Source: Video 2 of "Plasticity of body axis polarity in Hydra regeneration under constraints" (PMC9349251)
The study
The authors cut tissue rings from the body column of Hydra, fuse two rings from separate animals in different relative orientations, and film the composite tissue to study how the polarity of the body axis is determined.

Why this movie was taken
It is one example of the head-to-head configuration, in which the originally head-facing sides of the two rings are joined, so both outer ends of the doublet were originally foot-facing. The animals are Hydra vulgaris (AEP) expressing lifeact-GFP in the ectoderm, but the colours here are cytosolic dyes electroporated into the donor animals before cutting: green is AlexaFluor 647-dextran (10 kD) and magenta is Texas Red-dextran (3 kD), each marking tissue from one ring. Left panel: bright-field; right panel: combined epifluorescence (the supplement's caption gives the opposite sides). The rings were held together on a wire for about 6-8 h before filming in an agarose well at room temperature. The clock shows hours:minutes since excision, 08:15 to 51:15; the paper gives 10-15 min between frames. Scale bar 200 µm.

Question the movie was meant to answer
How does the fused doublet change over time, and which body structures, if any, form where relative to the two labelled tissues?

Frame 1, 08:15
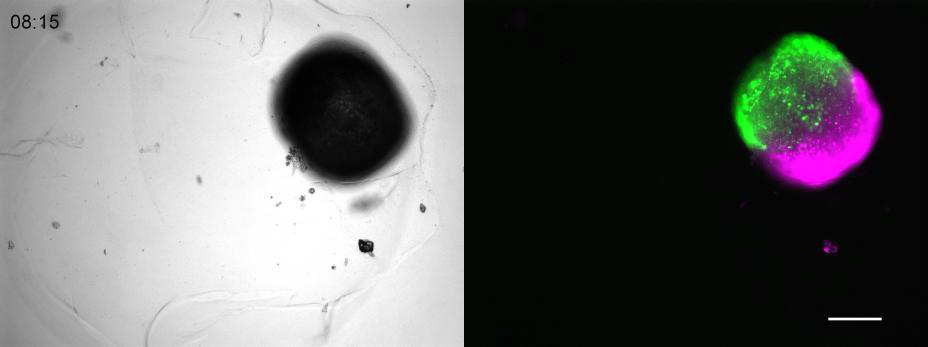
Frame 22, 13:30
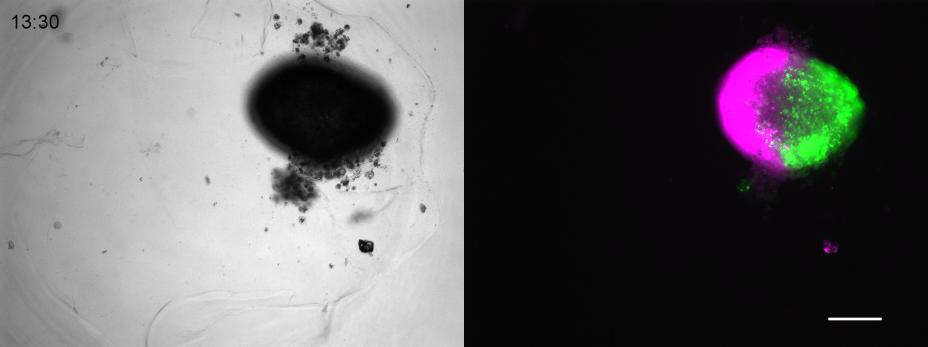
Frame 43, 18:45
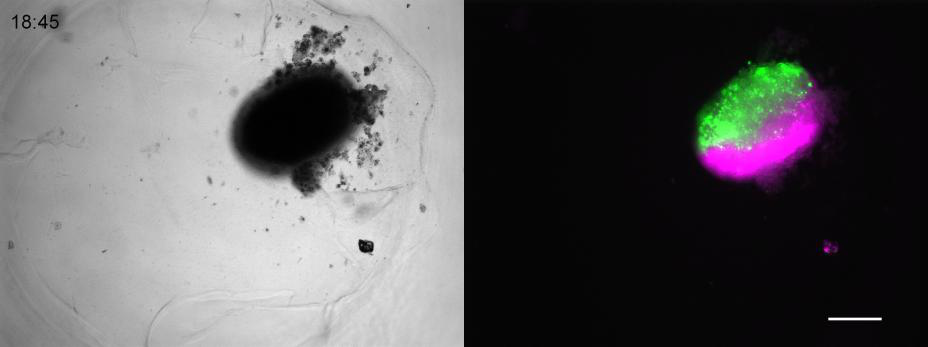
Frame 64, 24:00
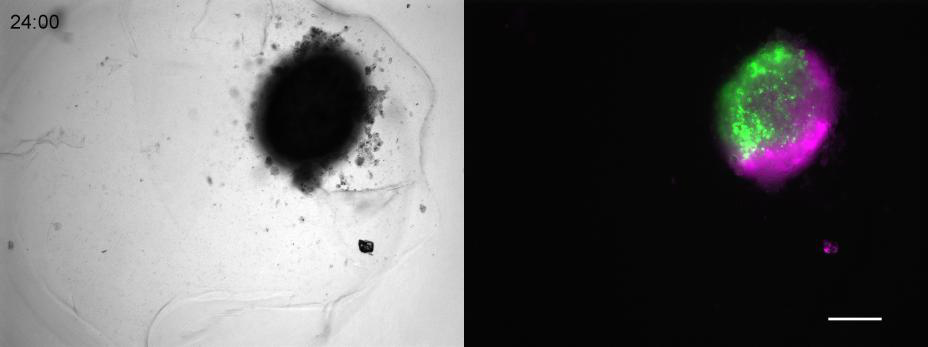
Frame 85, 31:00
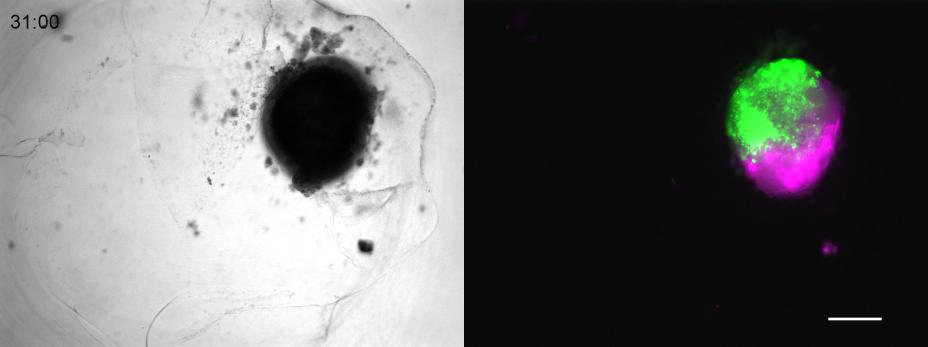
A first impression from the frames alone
Successive batches of shed or expelled cells appear on the AlexaFluor 647 side even as the body turns. Seen: the first clump (about 08:45-09:15) appears when AlexaFluor 647 tissue faces it. The dense clump after the 11:00-11:15 shrinkage appears on a different side, when AlexaFluor 647 tissue faces that way. The wide cell field at about 14:00 lies on a third side, again beside AlexaFluor 647 tissue. New out-of-focus clumps absent at 24:00 are present at 24:45, after the abrupt 24:00-24:15 shrinkage, on the side that tissue then faces. The deposits differ in well position but share a tissue side. Inference: the exit or shedding site is probably fixed in the tissue, in or near the AlexaFluor 647 ring. According to the work cited in the notes, spheroid tears occur at actin foci, chiefly the future head site, yet here this ring becomes the lower column. Alternatives: that ring was more damaged by electroporation or cutting and sheds dying cells, an unhealed end leaks, or body retraction uncovers earlier debris. If damage was unequal, it might also have biased which ring reversed.

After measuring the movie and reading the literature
Regenerating Hydra sheds cell clumps from one side
In one film, a ball of two fused Hydra rings shrinks abruptly and leaves cell clumps beside the ring that later becomes the lower body (two of two clear bulk events), but four other films of the study show such clumps at either end or at the future head.

What cannot be tested comes first: no hole, lumen dye or actin is visible and frames are 15 minutes apart, so rupture, a fixed exit and any effect on polarity remain inference.

What is seen is modest but real. Two Hydra rings, fused at their head-facing ends, form a hollow ball. At 08:45 a cell clump appears at the tip of the AlexaFluor 647 ring. By 11:15 the ball has rolled, the same ring faces the opposite way, and a second clump appears there. These are 2 of 2 clear bulk events, with 24% and 32% estimated volume loss. With a fixed smudge masked, new debris is 94% beside this ring against 47% expected, in 8 of 10 frames.

The limits matter. The pooled figure is mostly those two clumps; without them it falls to 55-80% on few pixels, and frames 30 and 40 have small deposits on the other side. Earlier versions of the map gave 54% and 75%. Most of the 14:00 cell field was already dark, ambiguous or hidden. The main clump at 24:15 was already visible at 20:30; only small clumps are new. Seven of twelve large shrinkages brought no bulk clump.

Among five other movies, four show debris at an end. Movies 1 and 5 discharge at both ends; Movie 6 at the Texas Red end; Movie 4 on the AlexaFluor 647 ring, but that is its future head; Movie 3 shows none. Large volume loss went with two of eight discharge frames tested. So the exit follows neither dye nor future foot.

The simplest reading is that the swollen ball ruptures or leaks near an end and throws out loose cells; shedding from a damaged ring is not excluded. The source paper draws aster-like actin defects at both outer ends of head-to-head doublets (Fig. 5), and the nearest paper opened, PMC11925399, finds ruptures only at actin foci, mostly at the future head, with expelled debris as a sign. The source paper does not use the words searched, though Fig. 1D shows the debris of this very sample; S2-S4 do not show it.

What is left as new is narrow: in one reversing doublet, both clear early discharges lie on the side that becomes the foot. That may be chance between two weak ends. Fast imaging with lifeact-GFP and a lumen dye in many head-to-head doublets, dyes swapped, would settle it.

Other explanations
1. Movement uncovers earlier debris: 0.85 for much of the 14:00 and 24:15 batches, 0.05 for clumps 1 and 2. For: a check pictures and counts. Against, for clumps 1 and 2: floor seen clear one frame before became dark.
2. Surface shedding from a damaged ring: 0.25. For: bulk shedding is early; not every discharge goes with volume loss. Against: sudden arrival with shrinkage in both bulk events. Not excluded; no dye swap within this configuration.
3. The AlexaFluor 647 label causes it: 0.05. Against: Movies 1 and 5 both ends, Movie 6 Texas Red end.
4. An unhealed cut end leaks: 0.35, overlaps the best explanation. For: wires just removed. Against as sole cause: Movie 1 at 19:15.
5. The vent marks the future foot or biases reversal: 0.05, untested. Against: Movie 4 vents at the future head; Movie 5 vents both ends though its single head forms at one.
6. Stage or display artefact: below 0.05 for clumps 1 and 2; landmarks stay fixed and rescaled frames were left out of the pooled map.

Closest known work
PMC11925399 (Development 2025; passages read) is nearest: in spheroids from tissue fragments, 33 rupture holes in 19 movies form exclusively at actin foci, recur there, and are biased to the future head; stretching events typically occur at both foci; visible debris expulsion is a listed criterion. Same: abrupt shrinkage with localised debris. Left as new: only that in one reversing fused doublet both clear early discharges lie on the future-foot side.
PMC8664257 (Sci Adv 2021; one passage): inflation, rupture, deflation cycles; nothing read on exit side.
PMC8872179 (Genes 2022; passages): folded strips keep polarity; no debris passage found.
PMC13089338 (Sci Adv 2026; passages): Nematostella aboral valve releases pressure through transient ruptures; another animal. It cites a 2007 paper on the aboral pore of Hydra, not opened.
PMC9349251: the source paper (opened).

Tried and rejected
First debris map (time-percentile background): false bright areas, no side bias (54% against 53%). Replaced by a per-frame background fit and then smudge masking with four threshold settings; the pooled bias depends on these corrections, clumps 1 and 2 are plain by eye. A rank correlation of new debris with area change (-0.28, p = 0.016) used the faulty map and is not relied on. The angle table in a check uses the same bad background. Dye identity of debris: not decisive in the main movie. Several automatic hits in other movies are false (for example Movie 1 frame 4) or unchecked; the Movie 5 hit at frame 17 is confounded because the body had just moved off that floor. Movie 4's pooled 97% includes late frames (59-60) not checked by eye. Debris after frame 72 was viewed but not counted.

